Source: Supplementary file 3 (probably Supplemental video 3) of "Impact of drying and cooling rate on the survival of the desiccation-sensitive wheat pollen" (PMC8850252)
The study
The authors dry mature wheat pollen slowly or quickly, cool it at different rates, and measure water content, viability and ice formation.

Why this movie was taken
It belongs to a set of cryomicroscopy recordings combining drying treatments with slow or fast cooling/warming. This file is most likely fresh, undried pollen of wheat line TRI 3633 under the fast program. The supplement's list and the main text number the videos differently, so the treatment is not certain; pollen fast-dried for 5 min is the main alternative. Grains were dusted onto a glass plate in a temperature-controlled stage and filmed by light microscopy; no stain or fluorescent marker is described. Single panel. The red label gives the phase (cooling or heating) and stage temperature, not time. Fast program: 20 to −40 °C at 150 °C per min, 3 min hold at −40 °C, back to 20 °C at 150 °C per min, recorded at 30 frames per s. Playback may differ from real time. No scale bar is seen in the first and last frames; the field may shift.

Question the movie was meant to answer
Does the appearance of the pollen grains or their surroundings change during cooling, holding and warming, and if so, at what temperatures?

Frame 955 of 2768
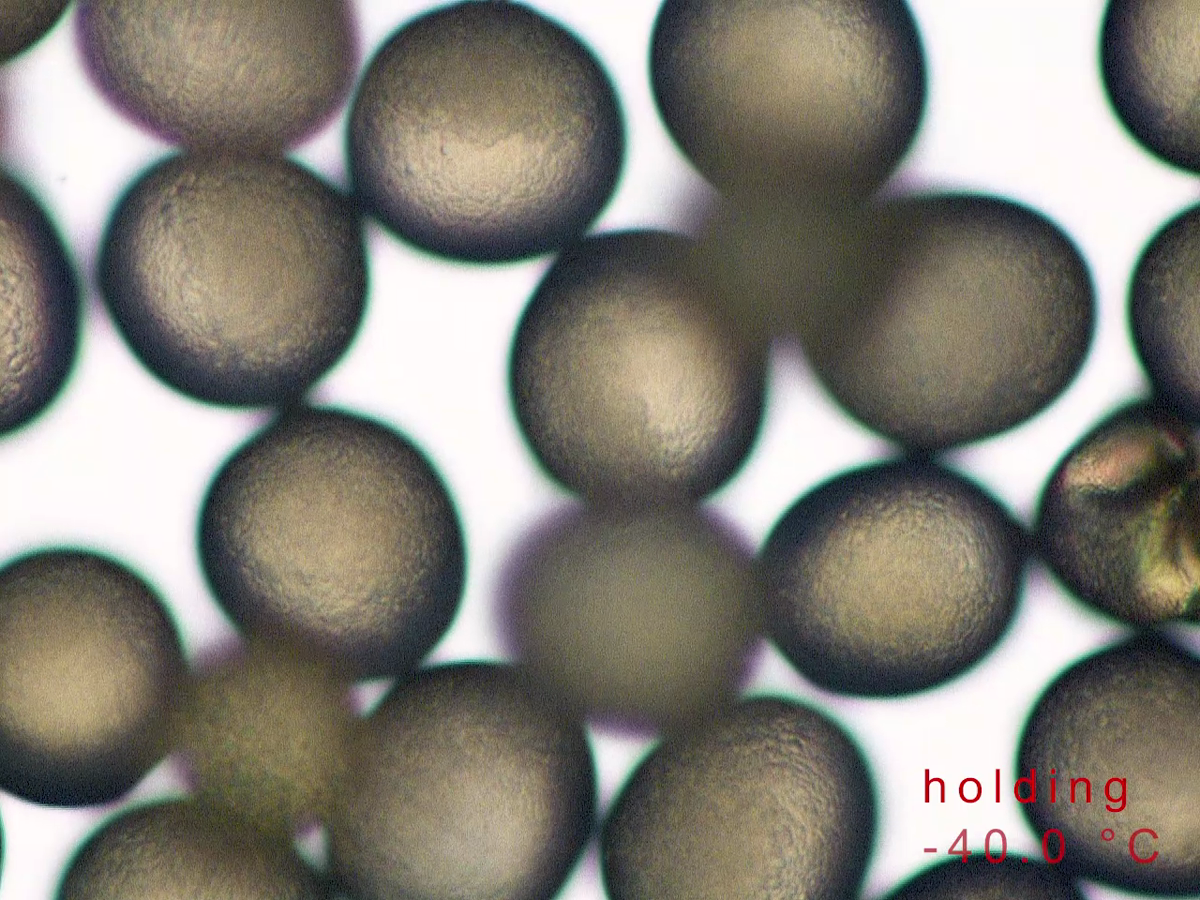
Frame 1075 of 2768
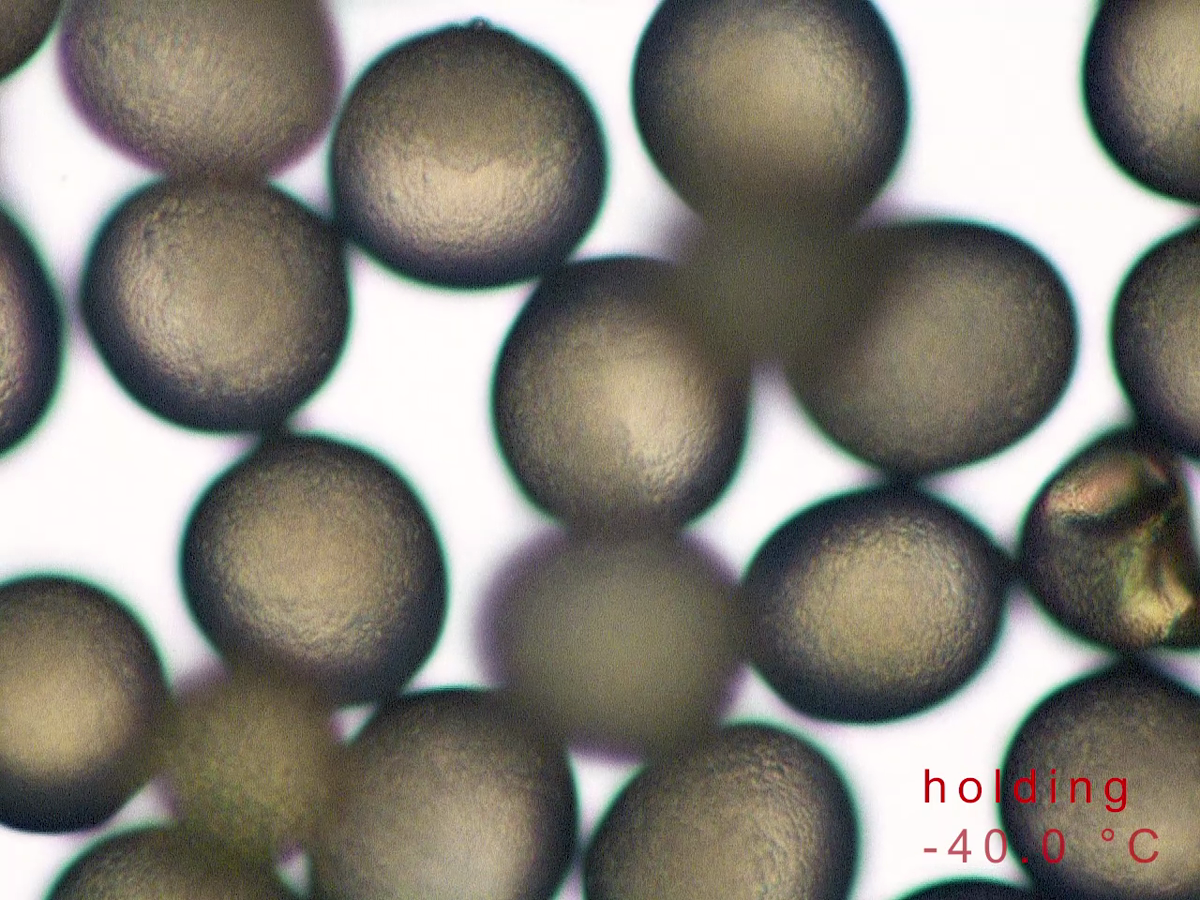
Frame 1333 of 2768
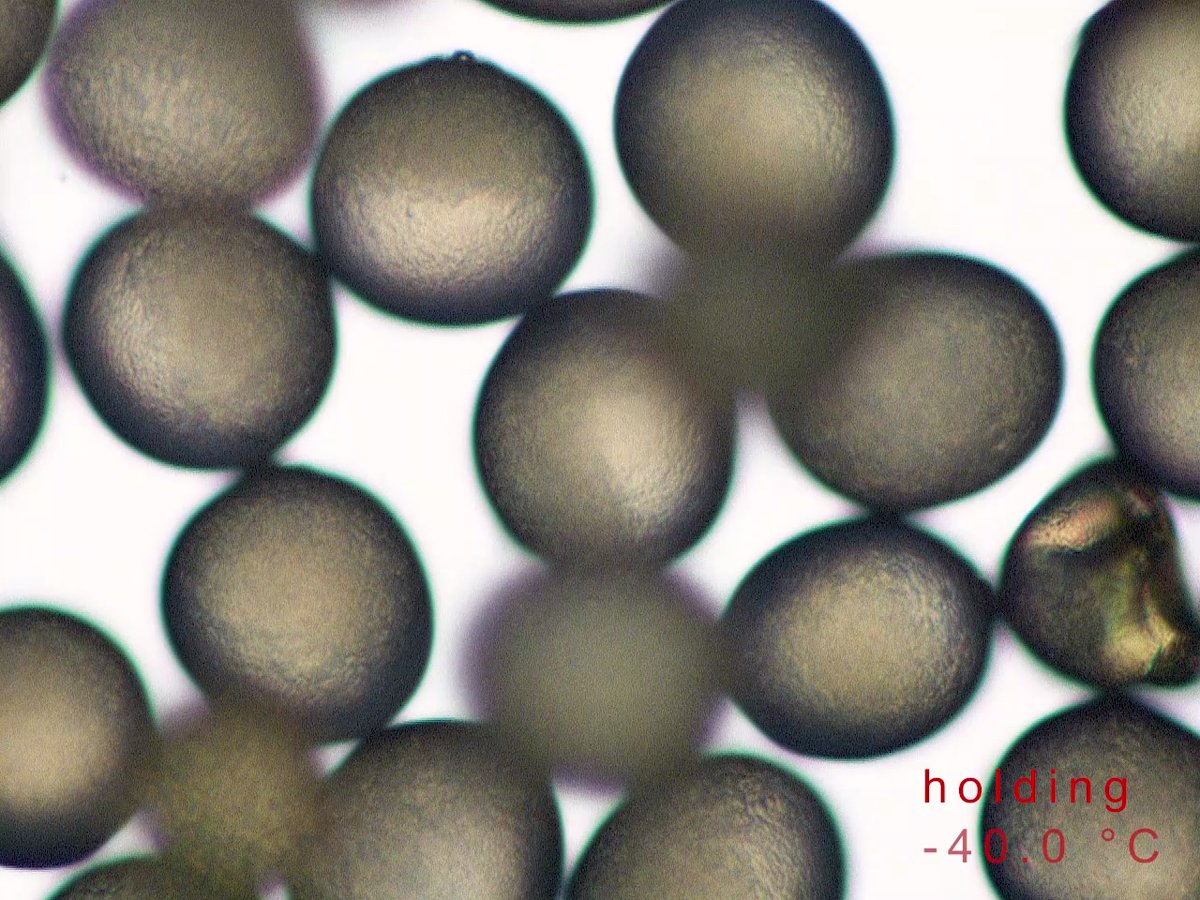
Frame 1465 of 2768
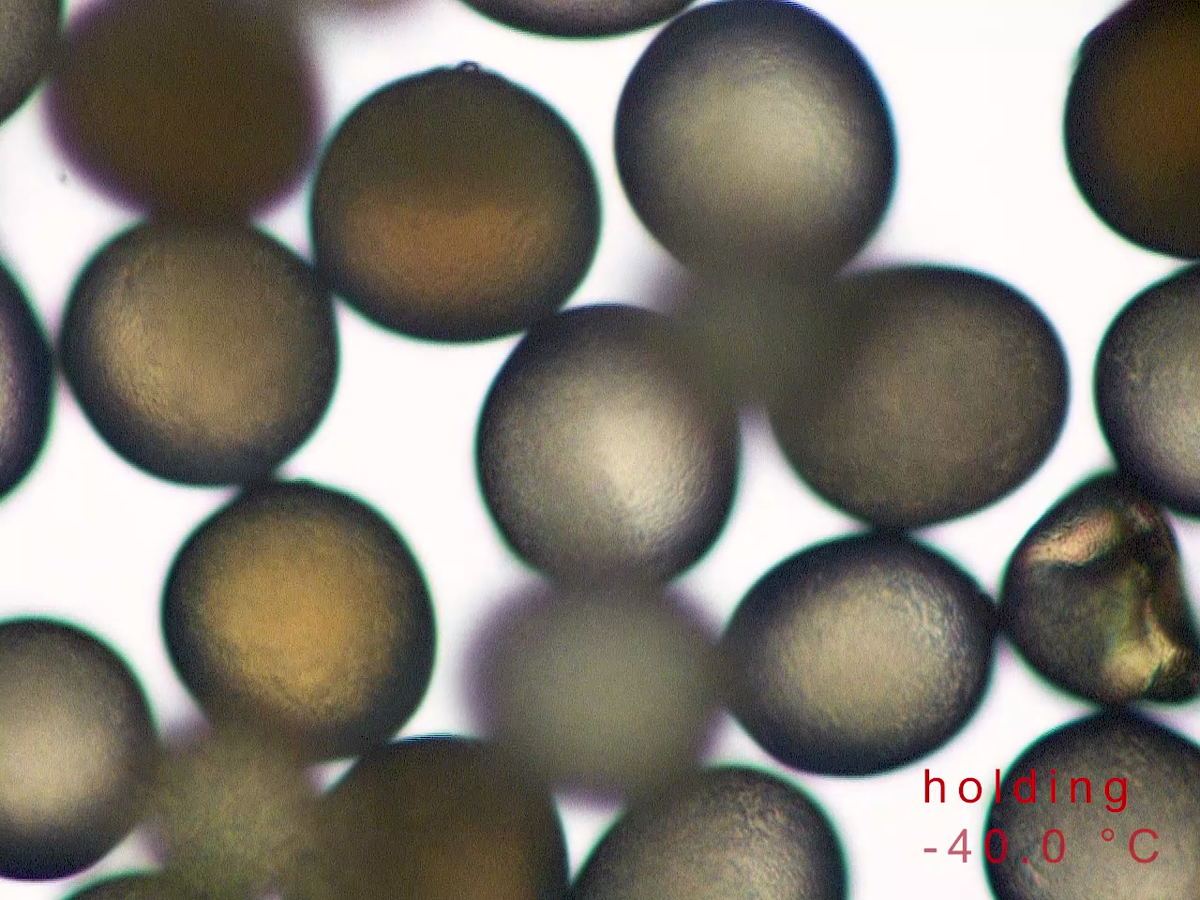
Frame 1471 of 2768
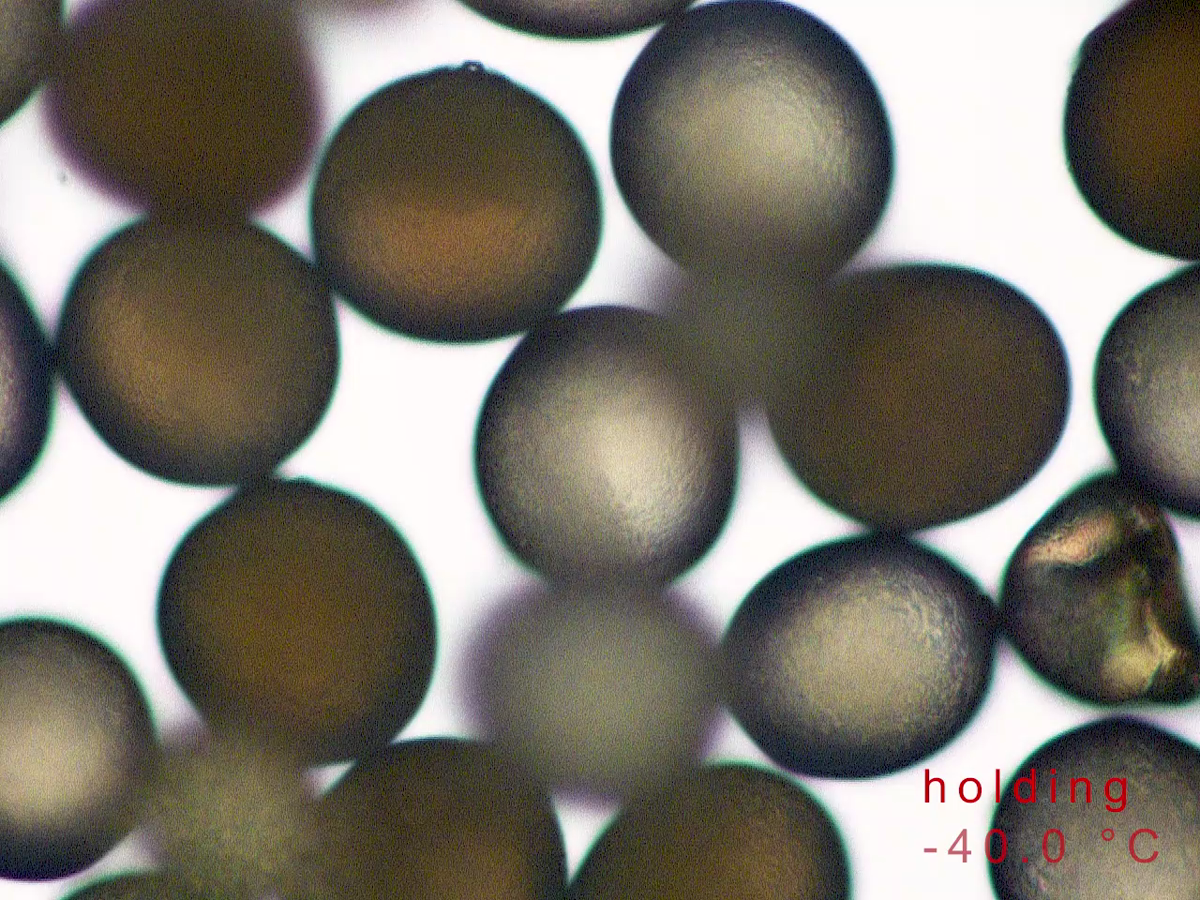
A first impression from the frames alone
A long silence, then nearly synchronous freezing: hard to explain by independent nucleation or by simple thermal lag. Seen: no grain darkens for about 18 s of hold. Then most of the roughly dozen visible hydrated grains darken between about frames 1438 and 1550 (under 4 s), starting at opposite edges of the field. Established: independent nucleation at constant temperature gives scattered waiting times, not a quiet delay followed by a burst. Inference: the notes blame thermal lag, but during warming the same grains clear and their frost melts within seconds of the ramp, which argues against an 18 s lag in the grains themselves. A trigger shared across the field is plausible: a late drop or overshoot in stage temperature, airborne ice particles, or contact seeding among grains that are all nearly ready to freeze.

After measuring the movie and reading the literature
Pollen froze in a burst; label cannot time it
In one video of fast-cooled wheat pollen, 17 of 17 reliably timed grains froze within about 3 seconds of each other, some 18 seconds after the label reached −40 °C, but the label is a linear counter, so grains freezing separately while still cooling could explain it without a shared trigger.

The decisive test, grain temperature during the hold, cannot be made: no sensor reading accompanies the movie. The cause of the delay is therefore inferred.

The event is real. In this one movie of fresh wheat pollen, 17 of 17 reliably timed grains turn brown between frames 1438 and 1536, 17.9 to 21.2 s after the label reaches −40 °C. One edge grain follows at about 22.7 s, one blurred object shows no clear change, and the collapsed grain never switches. A constant chance of freezing from the start of the label hold is rejected, so the reader was right on that point.

The reader's argument against thermal lag fails. It compares grains with a red label that falls by exactly 8.0 °C per 100 frames; the Methods say fast-program event temperatures were interpolated. On warming the label is late: in 8 of 8 grains, 74–94% of the blackening is complete before 'holding' ends. Matching the fast movie to the slow one puts true warming at least 7 s before the label. Whether the cooling label is wrong too is not shown.

A shared trigger is not needed. In the slow movie 8 of 11 grains freeze within 0.83 °C. Independent freezing at that threshold, with temperature still relaxing over 10–12 s, predicts medians of 15–22 s and widths of 1.5–4 s, against 19.3 and 2.3 s. No front or neighbour effect was found, in a small sample.

Several results cut the other way. The lag was chosen to fit, and the warming comparison slightly prefers a shorter one, so a slow real ramp may be part of the answer. The slow movie has 3 late grains of 11; the fast movie has 0 of 17, or 2 of 19 with doubtful objects (p = 0.05 and 0.33), though most predicted late grains would fall after the cut. Drift reverses just before the burst, which could mark a controller event. Bulk calorimetry shows a sharp spike for fresh pollen, compatible with collective freezing when packed. I lowered my confidence to about 65%.

The flash-dried fast movie also darkens late, but only 5 of 37 grains could be timed.

The paper reports darkening in the hold and a delay of ice formation, without times. Nucleation that follows changing temperature is known. What remains is modest: per-grain times, and a warning about this movie's label on warming.

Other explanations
(1) Independent nucleation at truly constant −40 °C from frame 901: rejected for the 17 grains, <1%. (2) Distinct field-wide trigger (late undershoot, controller event, airborne ice): about 15%. For: drift reversal before the burst, and the missing late tail. Against: not required; grains switch one by one over 3.3 s with no front. (3) Contact seeding: about 8%. Against: no neighbour or distance signal, but only 22 pairs. For: the DSC traces (supplementary file 9) show one very tall, narrow crystallization spike for fresh pollen of another line near −25 to −30 °C, as expected if packed grains can freeze collectively; that is my inference, and DSC has no single-grain view. (4) Genuine delay or deeper undercooling from fast cooling, near the paper's reading: about 10%; not testable without grain temperature. (5) Camera artefact: about 1%; grains switch individually on a stable background.

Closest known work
Nearest for the explanation: PMC10331829 (opened, passages): ice nucleation as an inhomogeneous Poisson process when temperature changes; same principle, but in 1 mL vials, not pollen. Nearest for the experiment: PMC8850252 (opened), the source: same darkening in the hold, no timing. PMC5042431 (opened, passages): abrupt intracellular-ice flashing in mouse embryos on a Linkam stage, with characteristic temperatures and cooling-rate dependence; different cells, external ice present. PMC4292310 (search abstract only): scattered random freezing of supercooled bamboo leaf units. What is left as new: per-grain freezing times for 17 grains in one movie and the finding that its label is mistimed on warming. No paper on single-grain pollen freezing times came up in 6 searches.

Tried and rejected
Constant-hazard model: rejected. Front, distance and neighbour tests: null, low power. Drift as a thermometer: suggestive, uncalibrated. Automated timing in the flash-dried movie: failed for 32 of 37 grains, so not used for burst width. Unrestricted drop search in the slow movie first picked a camera jump at frame 2065; rerun before 2050. Mapping the slow movie's full distribution with one lag: core roughly fits, late tail does not clearly appear. Frost loss as a 0 °C marker: dropped, since slow-movie frost vanishes near −30 °C.

